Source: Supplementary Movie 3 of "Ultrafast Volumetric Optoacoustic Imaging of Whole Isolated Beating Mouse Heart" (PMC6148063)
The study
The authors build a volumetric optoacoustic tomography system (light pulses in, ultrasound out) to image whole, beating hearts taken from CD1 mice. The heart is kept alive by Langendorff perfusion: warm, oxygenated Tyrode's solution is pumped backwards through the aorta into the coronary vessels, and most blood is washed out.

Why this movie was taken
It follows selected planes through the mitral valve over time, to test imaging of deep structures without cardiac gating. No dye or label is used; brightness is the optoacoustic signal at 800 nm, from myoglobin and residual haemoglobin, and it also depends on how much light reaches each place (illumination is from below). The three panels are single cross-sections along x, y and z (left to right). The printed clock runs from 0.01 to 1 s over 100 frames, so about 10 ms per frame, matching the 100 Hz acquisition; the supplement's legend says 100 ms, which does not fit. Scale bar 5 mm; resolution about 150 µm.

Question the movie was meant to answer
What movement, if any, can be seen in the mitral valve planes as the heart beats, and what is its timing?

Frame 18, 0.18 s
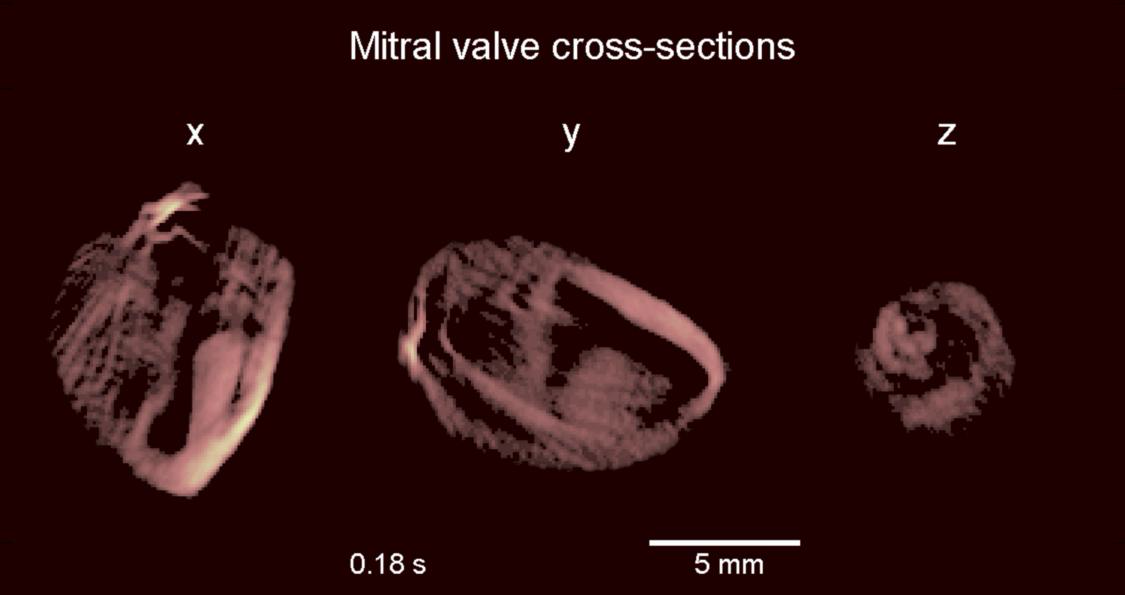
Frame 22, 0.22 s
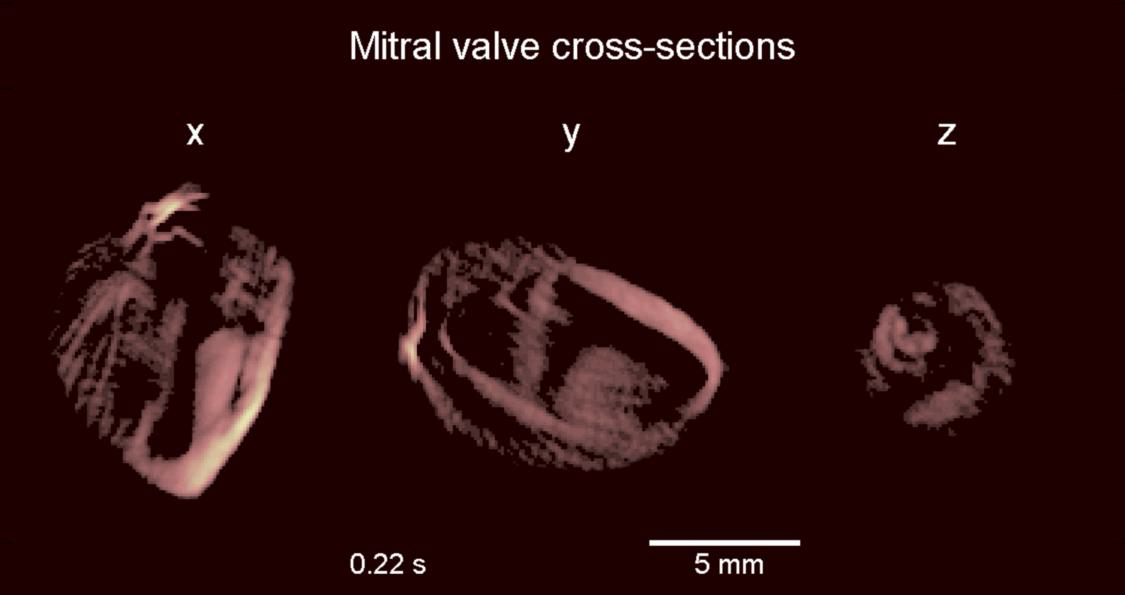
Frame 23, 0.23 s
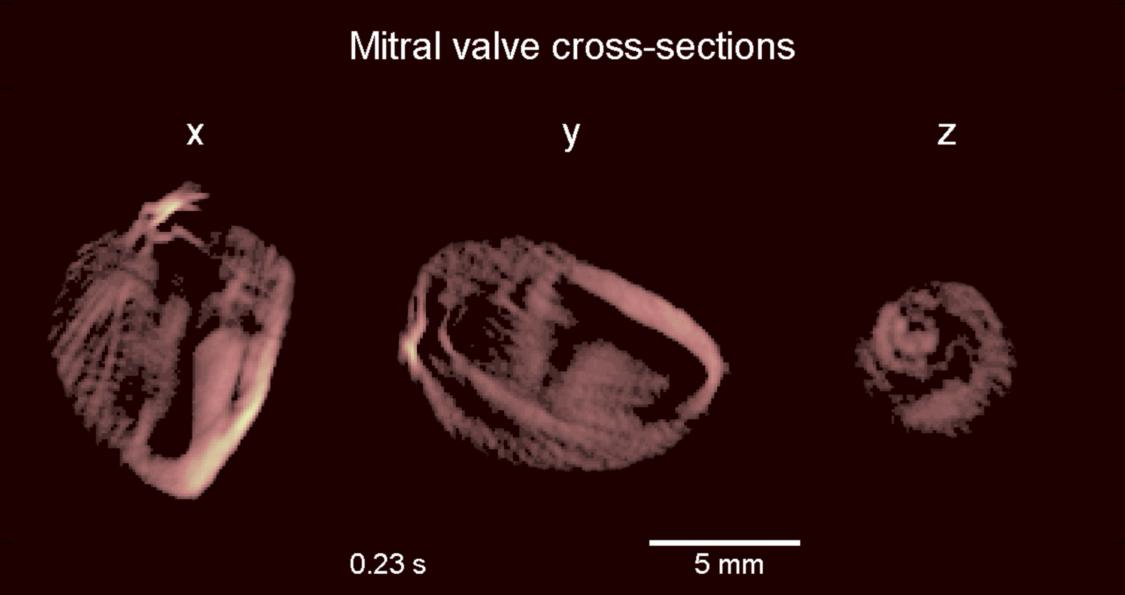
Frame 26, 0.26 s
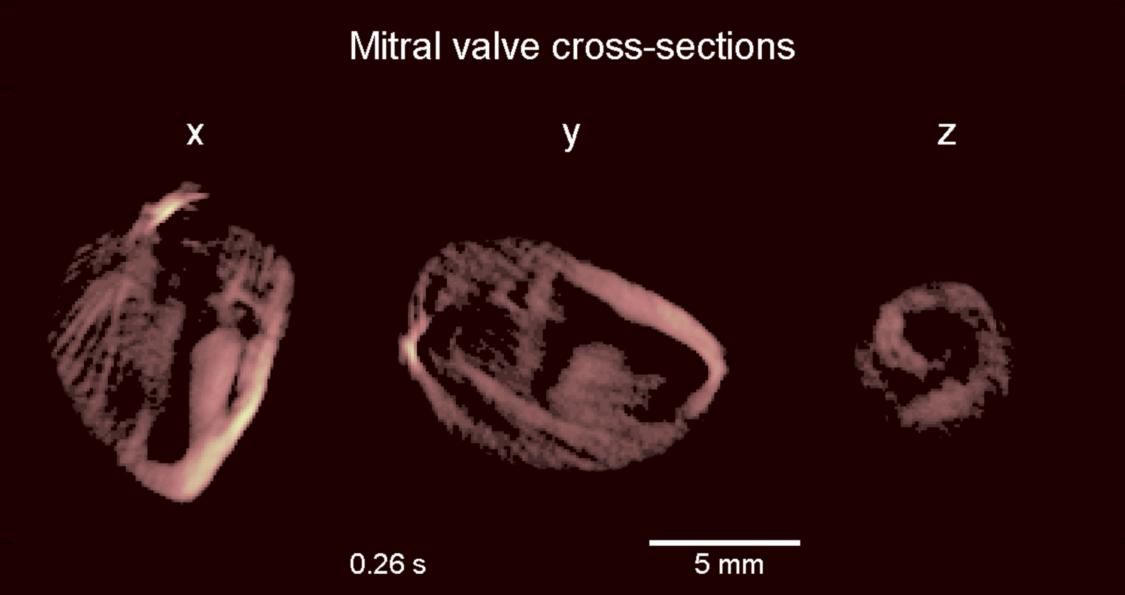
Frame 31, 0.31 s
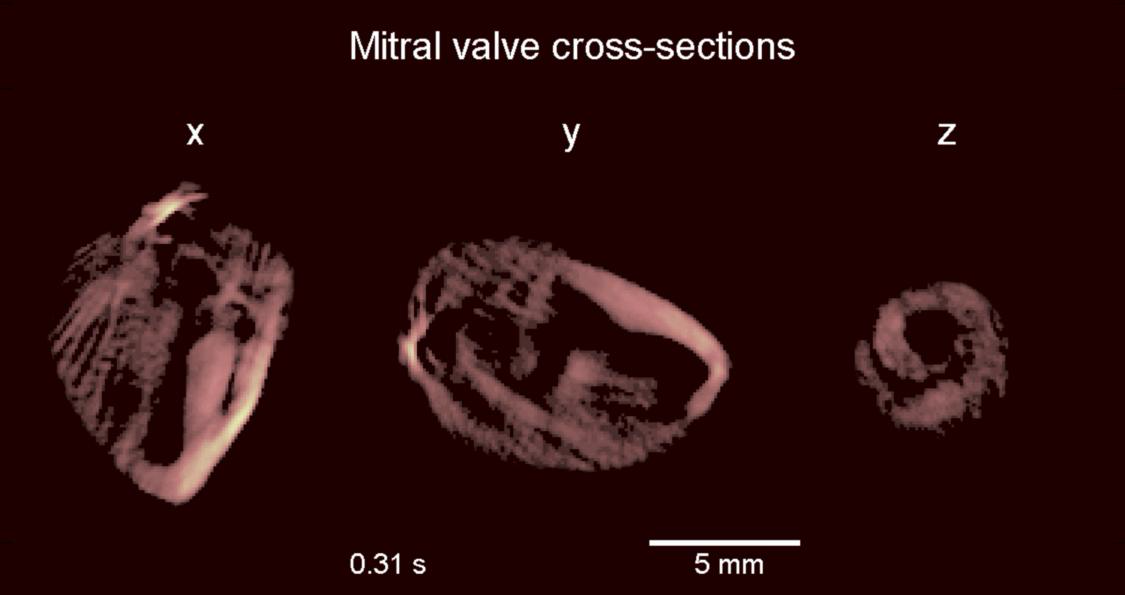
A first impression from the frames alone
The valve tissue is not static during the hold: the curl changes from an open U toward a small closed ring. Frames: early in each hold the z tissue has two lobes or a U (0.15–0.18, 0.48–0.51, 0.80–0.83 s). Later it looks more like a spiral or small ring (0.20–0.23, 0.57, 0.85–0.88 s). The notes put this partly down to better detection, but at 0.88 s weakly lit muscle is among the faintest in the movie and the ring is still clear. Inference: leaflets may keep billowing or press together, the annulus may narrow, or papillary pull may reshape them under rising pressure. The slow longitudinal shift of the heart could also bring a different level into the plane.

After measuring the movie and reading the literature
Valve-plane tissue reshapes during each mouse heartbeat
In one isolated beating mouse heart, thin tissue at the base of the ventricle slowly changed outline in the same way in all three contractions filmed; simple shifts through the imaging plane did not explain it along the two lines where this could be tested, but the cause remains unproven.

Tests against the claim first. The 'closed ring' does not hold: the upper rim rose slightly in 2 of 3 beats, not in the third, and the notch stayed open. A plane that follows the annulus cannot be built from a single z slice. The outline's tracking of the septum (rho -0.91) disappears when the smooth phase trend is removed (0.01), so it is no evidence of coupling. Leaflet row does not correlate with the shape score (0.11).

What is seen: in 3 of 3 holds of one heart, the tissue in the z lumen changes outline in the same order. Its bulb moves down, its right tip shortens and a slit opens at lower left. A template from two beats predicts the third each time, beats all circular shifts, and survives brightness normalisation and binary masks. The late shape goes with dimmer frames, so better detection is not the cause. By phase, the beats lie on one curve: flat about 35 ms, change over about 30-40 ms, then a plateau.

What it is: matching signals between panels shows the z slice cutting the crown of a thin arch. On the two lines where neighbouring levels are visible, I let the sheet shift along z. In 0 of 6 tests did this explain the change; best shifts were 0-0.1 voxel, while a 2D shift search did explain most of the septum's change in 3 of 3 beats. This went against my first leading explanation, a fixed slice through a moving dome. A local change of the sheet is now favoured (about 55%), but its displacements are 25-70 micrometres, below the 150 micrometre resolution, and tilt off these lines and reconstruction side-lobes remain possible.

Two frames, 46 and 58, show a solid disc and a smooth arch. They fall between open and held states, but both come from one beat, and the other beats were not sampled at that phase.

Untested: cause, pressure, papillary pull, contact with the cannula, and whether this tissue is mitral or aortic root. Annular narrowing is not supported by crude gap widths, which mostly stay or widen, with narrowing at 2 of 7 x rows.

The paper, with Figures 1-3 and supplement viewed, calls valves binary and shows neither change. Changes within systole are known in human closed mitral valves (PMC5946441), and the moving-plane confound in MR (PMC7217167). Seven searches found no report in this preparation. What is new is small: one heart, three beats, cause open.

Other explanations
1) Sub-resolution change of section level or tilt through the dome's crown: not supported by 0 of 6 line tests, but these cover only two lines of the plane and a tangential crown is sensitive to tiny tilts; about 25%.
2) Reconstruction or brightness artefact: gain and detection are rejected by normalised and binary tests and by the negative relation to brightness. But band-limited side-lobes could sculpt slits beside a thin sheet; alternating shells appear in disc-minus-hold maps, and the data were filtered 0.1-7 MHz. About 12%.
3) Aortic root, or sheet held against the 21-gauge cannula: the left part stays at row 18.7-19.0 in all but one hold measurement and the suture is nearly motionless; Figure 1 shows cannula, suture and aortic valve at this end of the heart. Contact and tissue identity untested; about 8%.
4) Bulk longitudinal shift as sole cause: against; under 2%.
5) Annular narrowing: not supported; gaps mostly similar or wider late (x rows 24-28 wider; rows 29-30 narrower, 23.0 to 20.9 and 21.6 to 20.8; y columns equal or wider except 18.6 to 18.4). These gaps are crude stand-ins for the annulus.

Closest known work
PMC6148063 (opened): same heart and movie; opening and closing reported, valves called binary. PMC5946441 (opened, passages): nearest known result; human 3D echo within systole, controls with annulus area and tenting changing mainly early and active anterior-leaflet area rising throughout systole. Same: the closed mitral valve is not static. Differs: species, loaded hearts, 3D tracking. Left as new: only that a phase-locked outline change is visible in this mouse preparation, n = 1 heart, 3 beats. PMC7217167 (opened, passages): the mitral valve moves in and out of a fixed MR plane; same confound, different purpose. PMC11165471 (seen in search, not opened): optoacoustics of embryonic mouse heart.

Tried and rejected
First z crops, and the z ROI in a check, were misplaced and cut the ring; replaced by checks. First plane search cut the top of the x panel; replaced by a check. Fixed-slice shift as leading explanation: demoted after a check. Septal coupling as evidence: dropped, since it vanishes once phase is removed. Leaflet row versus shape score: no correlation (rho 0.11, p 0.53). Opening angle and hole area not used: the rim is at display threshold. Other movies do not show this plane over time.

